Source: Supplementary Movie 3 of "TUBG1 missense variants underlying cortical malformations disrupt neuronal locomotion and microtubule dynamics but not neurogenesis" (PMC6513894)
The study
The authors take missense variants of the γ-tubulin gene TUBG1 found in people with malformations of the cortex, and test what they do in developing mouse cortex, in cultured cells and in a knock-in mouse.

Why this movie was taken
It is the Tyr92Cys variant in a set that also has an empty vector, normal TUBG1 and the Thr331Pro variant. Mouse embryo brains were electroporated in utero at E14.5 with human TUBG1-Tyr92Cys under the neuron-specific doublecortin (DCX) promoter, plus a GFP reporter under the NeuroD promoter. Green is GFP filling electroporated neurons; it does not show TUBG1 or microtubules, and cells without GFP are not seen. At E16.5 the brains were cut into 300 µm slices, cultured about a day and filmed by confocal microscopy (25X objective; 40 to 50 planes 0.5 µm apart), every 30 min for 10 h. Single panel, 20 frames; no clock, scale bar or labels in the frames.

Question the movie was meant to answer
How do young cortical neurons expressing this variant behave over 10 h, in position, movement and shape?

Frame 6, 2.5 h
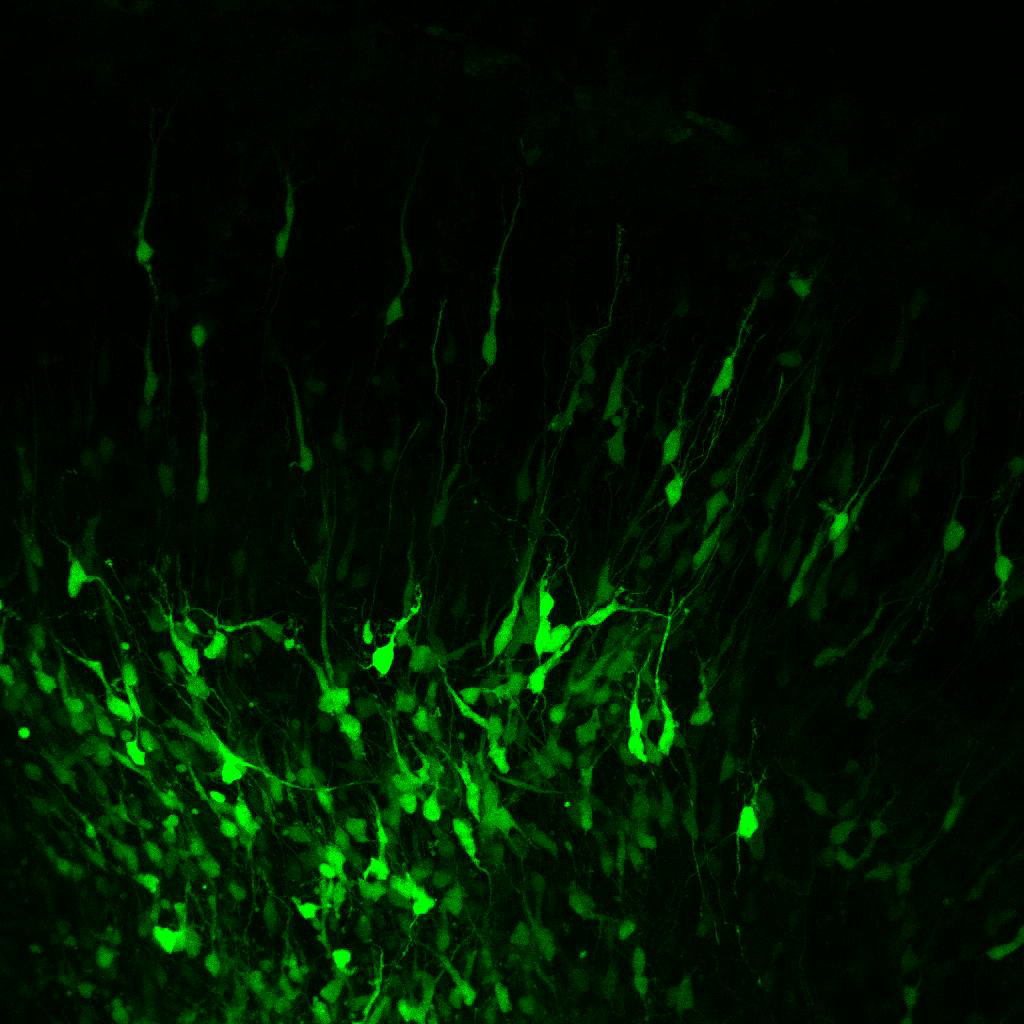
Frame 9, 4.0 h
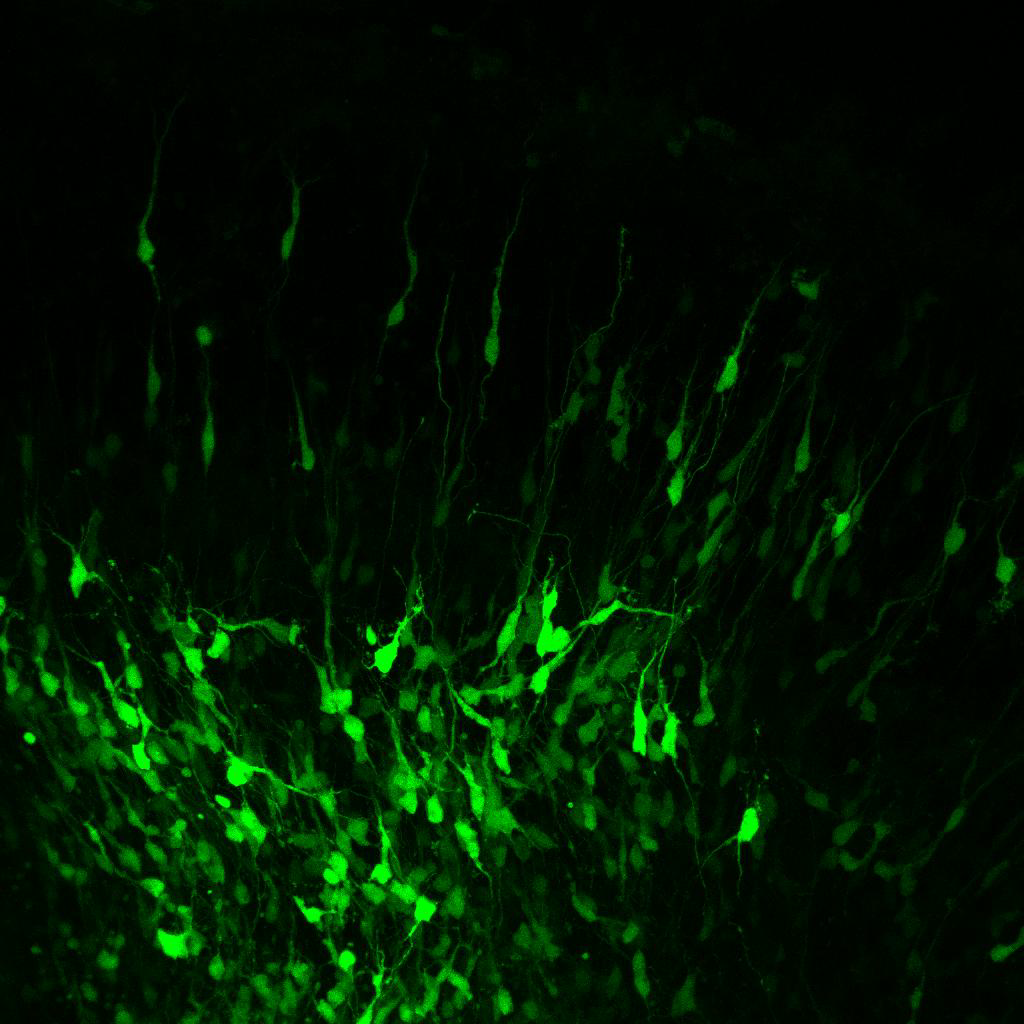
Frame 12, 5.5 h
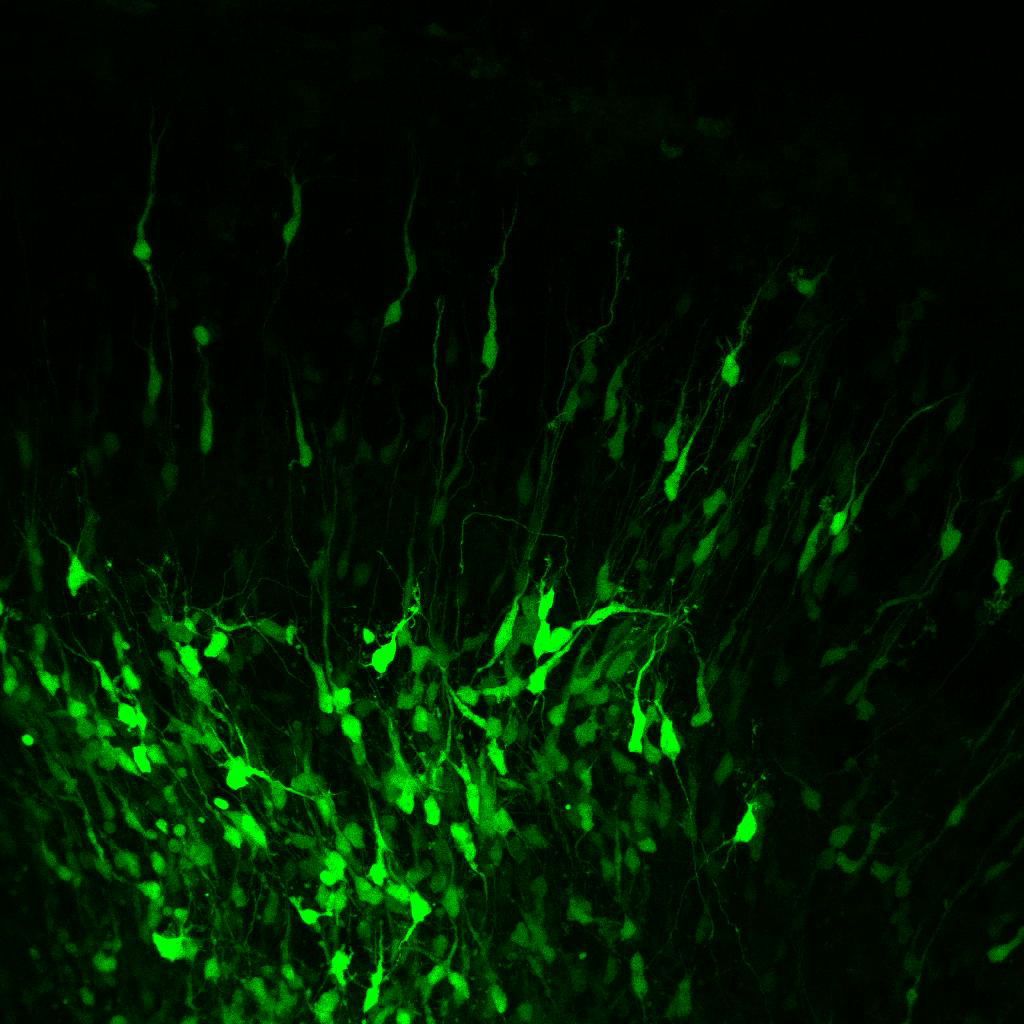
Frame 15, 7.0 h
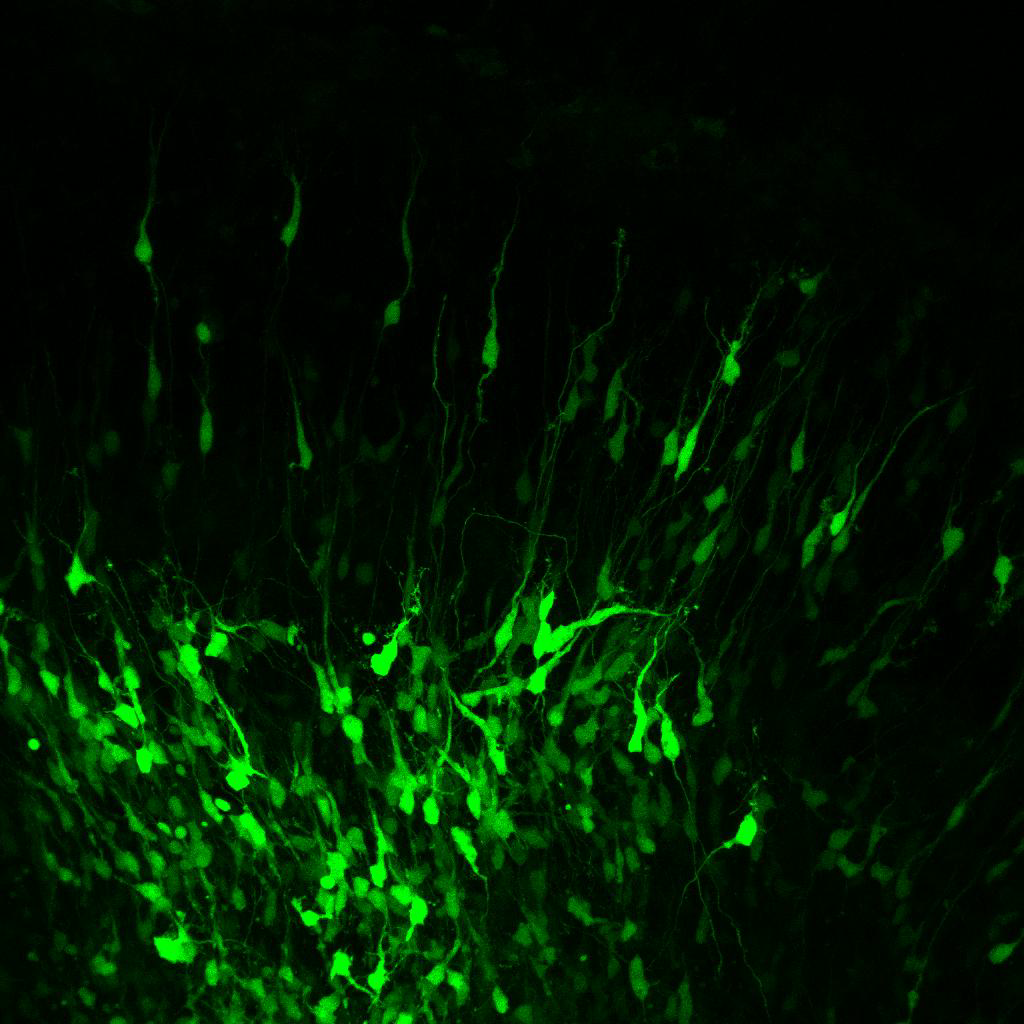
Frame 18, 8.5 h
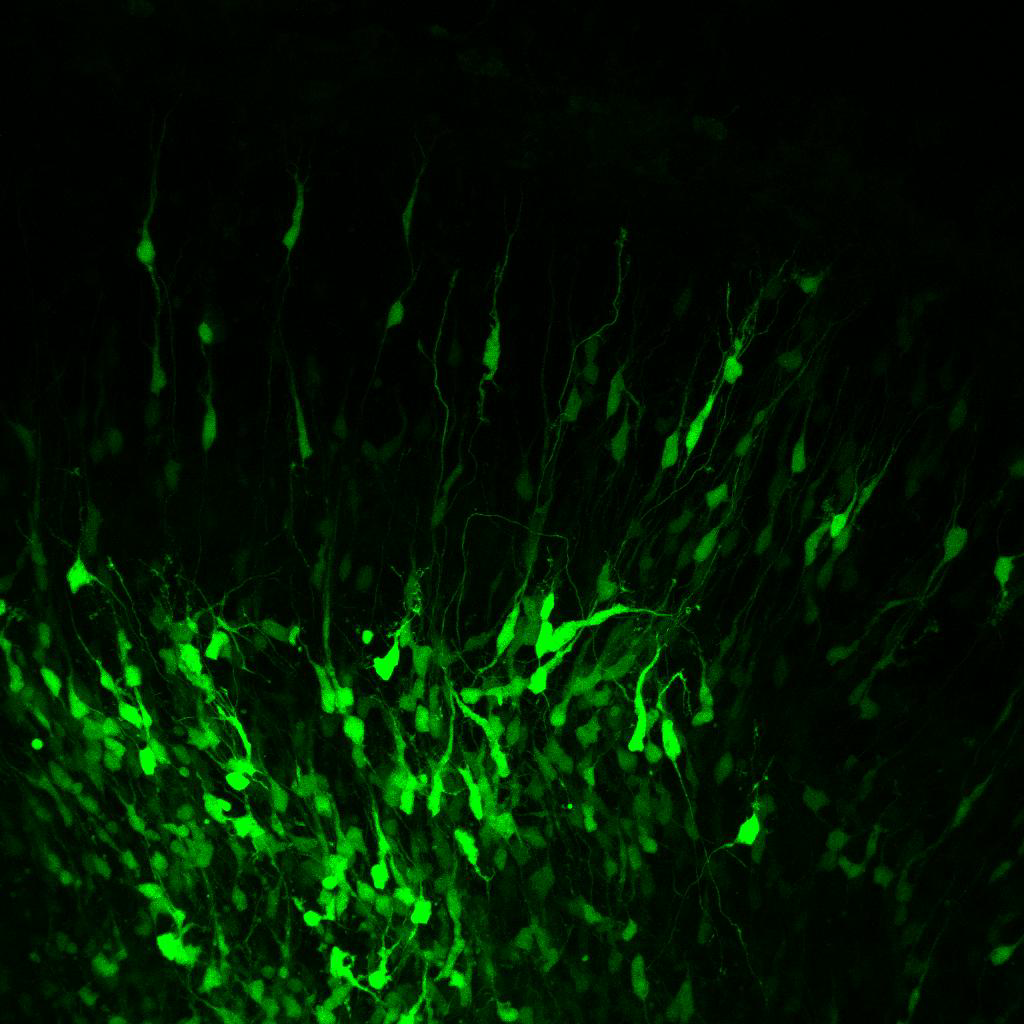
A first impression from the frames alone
One stationary neuron swaps its dominant process: the sideways process thickens as the old pia-directed trunk thins, then is withdrawn as a new trunk forms and branches. Frames show: a sideways process absent at 1.0 h is several soma lengths long by 2.5 h, and its proximal part stays thick until about 5.5 h while the old pia-directed trunk thins. Thin strands on the pial side then thicken into a new trunk (about 5.0 to 7.0 h) as the sideways process shortens to a stub. The new trunk sprouts fine branches from 7.5 h, and the soma does not travel. Known: multipolar neurons try several processes before choosing one. Inference: the reciprocal thickness suggests processes compete for a limited supply of cytoplasm or microtubules, with a choice that does not become stable. The new trunk assembling from several fine strands, rather than by re-thickening the old one, is the less expected part. It is one cell, with no control panel here.

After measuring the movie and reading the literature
A stalled neuron replaces its main arm twice
In one young brain cell that stays nearly in place for about ten hours, the main arm is pulled in, a sideways arm grows and is pulled in, and a new main arm forms; parts of this were also seen in three cells from control slices, so nothing here ties it to the gene variant.

What was not done comes first: swaps were not counted blind across groups, the z-stack was not available, and no cytoskeletal label exists. So cause and frequency are untested, and the double exchange rests on 1 cell in 1 movie.

Young cortical neurons leaving the deep zone try several arms before keeping one that points to the brain surface. This cell does so unusually visibly. It starts with a thick surface-directed arm whose bright part is drawn back by 3 h, its reach falling from 78 to 25 pixels. A thin sideways arm appears at about 1.5 h, is long by 2.5 h, thickest near 4.5 h and a stub by 7.5 h. From 5.5 h two fine strands appear on the surface side; by 7 h one thick trunk is there, later tufted. Whether the strands join, or one thickens while the other fades, cannot be told. A sham direction stays empty, and drift and brightness change are small. The soma moves slightly, away from the surface.

The reader's interpretation is only partly supported. The first exchange is sequential, not reciprocal: the sideways arm thickens after the trunk is mostly gone. The second overlaps. Correlations between arms are not negative step by step, and the one negative level correlation is matched by the sham. Neighbours contaminate the sectors, so limited supply is neither shown nor excluded.

Parts of the sequence were seen in 3 hand-picked control cells in 2 of 5 other movies. In empty vector, one cell replaces its arm within about 1.5 h, though it travels along the new one; a second turns forked strands into a trunk and moves up, but withdrawal of its sideways arm is not cleanly measured. In normal TUBG1, one cell goes from two strands to one trunk, by eye. None shows the full double exchange. One Thr331Pro crop gave no clear match; the knock-in pair was seen only in overview. The automatic screen missed the known cell, so a Tyr92Cys increase remains possible.

The source paper counts changes between two-armed and many-armed shapes, with no significant variant effect, but I found no description of single arms. The nearest opened paper reports alternating neurite growth in cortical slices with somatic actin waves; reviews describe the general behaviour. What is left as new is one detailed example.

Verdict: real, most likely known polarity searching; low novelty.

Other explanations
Shared limited supply of cytoplasm or microtubules (about 25% as contributor): for, the second exchange overlaps in frames 12-16 and clipped soma area is largest at frame 14 (354 px); against, the first exchange is sequential and correlations are not negative. GFP shows no microtubules.
Actin wave from the soma that retracts arms and then favours one (about 30% as contributor): for, the retract-then-extend order and a report in E15.5 acute slices; against, no actin label and 30-min sampling.
Failed first axon (about 20%): for, a tangential first axon is known; against, withdrawn by frame 16, no marker.
Different overlapping cells (about 10% for the main sequence): for, dim neighbours under the old trunk and in the sideways sector; against, each arm meets the same saturated soma in successive frames. No z-stack to settle it.
The two strands do not join: one thickens and the other fades (about 45%, against joining). The projection cannot tell.
Tyr92Cys-specific unstable choice (about 10%): for, the only full double exchange is in this movie; against, parts in 3 control cells and Fig. 3f,g. No rate test.
Drift, bleaching or focus: under 5%.
The contributors can coexist with the best explanation.

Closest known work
Nearest: PMC13538037 (opened, passages), Nature 2026: in culture and E15.5 cortical slices, unpolarised neurons alternate extension and retraction, with one neurite extending at a time, linked to somatic actin waves. Same: alternating arms in slices. Different: no actin label here, and loss of a thick pia-directed trunk was not described in the passages read.
PMC4231986 (opened, passages): review; IZ multipolar cells extend and retract arms in all directions, then stabilise a pia-directed one.
PMC4389351 (opened, passages): review; a tangential axon forms first, then a leading process from the other arms. Here the sideways arm is withdrawn.
PMC4805541 (opened, passages): cultured rat hippocampal neurons; actin waves transiently widen neurites.
PMC3911915, PMC3240471 (not opened; search openings only): models of resource competition.
Left as new: one cell's detailed double exchange, with a rebuilt trunk starting from fine strands.

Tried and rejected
The first crops were of the wrong place. The first sector measure was too wide and mixed in neighbours; narrower sectors with a sham replaced it but contamination remains. The automatic swap screen scored the target 31, below its cut-off of 40, with a neighbour as final direction, so it failed its own positive control; it served only to suggest cells. Sector correlation as a test of reciprocity did not support it and is too noisy to exclude it. Fixed-line measures in control cells are affected by soma movement and neighbours. All 40 tool calls are used, so no further count or figure could be added at this revision.

